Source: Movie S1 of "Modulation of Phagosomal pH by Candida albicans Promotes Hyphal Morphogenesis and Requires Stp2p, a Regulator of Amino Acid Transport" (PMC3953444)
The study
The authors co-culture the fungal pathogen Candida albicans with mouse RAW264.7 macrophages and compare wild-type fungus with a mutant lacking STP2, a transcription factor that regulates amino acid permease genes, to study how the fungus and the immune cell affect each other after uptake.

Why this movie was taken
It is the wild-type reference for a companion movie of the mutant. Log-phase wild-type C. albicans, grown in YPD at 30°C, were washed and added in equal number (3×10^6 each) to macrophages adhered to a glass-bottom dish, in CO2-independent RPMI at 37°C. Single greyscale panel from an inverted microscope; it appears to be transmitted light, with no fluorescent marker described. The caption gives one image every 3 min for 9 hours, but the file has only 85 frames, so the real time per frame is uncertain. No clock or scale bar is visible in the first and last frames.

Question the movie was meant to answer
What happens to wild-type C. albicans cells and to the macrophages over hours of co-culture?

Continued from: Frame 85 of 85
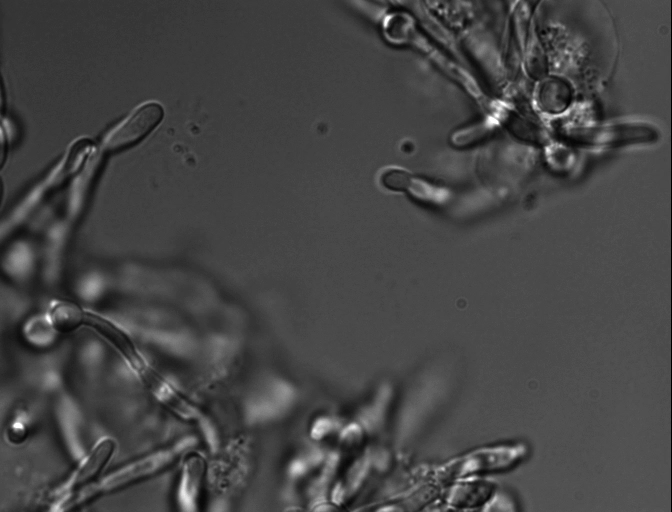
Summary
*C. albicans* and RAW264.7 macrophages compete inside the phagosome: the host confines the yeast while the fungus tries to germinate and build hyphae. Early on (frames 1–6), macrophages captured yeast and held round bodies, though some of these were probably vacuoles. Through about frame 40 they stayed motile and contractile, with cargo enclosed. Meanwhile probable hyphae grew inside them: a finger in the left macrophage, visible from about frame 21, doubled its reach between frames 28 and 40; a polar rod showed in the upper one (by frame 33) and a germ tube in the lower-right one (by frame 35). The upper host collapsed between frames 42 and 43 and the lower-right one by 50, both around fungal filaments. The left host followed by frame 60, the granular one by 70, the central one and another in the right-hand cluster by 74, and the small lower one at 78–79. Fungal tips kept extending to frame 85.

If 85 frames span 9 h, frames 40, 51 and 83 fall near 4.2, 5.4 and 8.8 h; at 3 min per frame, near 2.0, 2.5 and 4.1 h.

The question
Wild-type *C. albicans* is engulfed, survives, forms hyphae inside macrophages, outlasts their collapse and keeps growing. Macrophages first stay vigorous, then most of those followed in this field lose their outlines and become granular remnants. The movie answers this clearly in qualitative terms: frames 1 and 20 show enclosed cargo, 33 and 40 probable early hyphal growth, 51 and 60 host collapse, and 63 to 85 outgrowth.

It answers only partly on timing and numbers, because the interval is uncertain, the field is small, and cells drift or leave focus. It cannot show phagosomal pH, amino acid use or the mode of death. In the companion *stp2*Δ movie, also 85 frames, the fungal bodies stay round and I see no filament and no comparable host collapse, so the outgrowth here depends on Stp2 as far as one field each can show; how Stp2 acts is not visible.

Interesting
1. Host collapse was abrupt, sometimes with a thin membrane balloon (frames 51, 63). This suggests sudden membrane permeabilisation; I am fairly confident of lysis but not its cause. RAW264.7 cells lack ASC (PMC6362307), which makes ASC-dependent pyroptosis less likely, and candidalysin can lyse phagocytes without the inflammasome (PMC6189146). Propidium iodide imaging, gasdermin D knockout and ASC-restored cells could separate pathways; yeast-locked fungi would test the need for hyphae.

2. The granular macrophage took up a yeast at frames 3–5 that never visibly germinated, then frayed after hyphae from two neighbours reached it (frames 63–70). External hyphae or secreted toxin might kill it, but the hidden yeast could too; my confidence is low. Inside/outside fungal staining, *ECE1* mutants and hyphae separated by a filter could test this.

3. Some fungi formed constricted, elongated segments beside parallel-sided hyphae (frames 74–85). Leaving the host may relax the hyphal programme, but a similar constricted chain lay free at frame 53, so the medium may simply support mixed forms; my confidence is low to moderate. Septin and hyphal-promoter reporters, compared with fungus grown alone, would help.

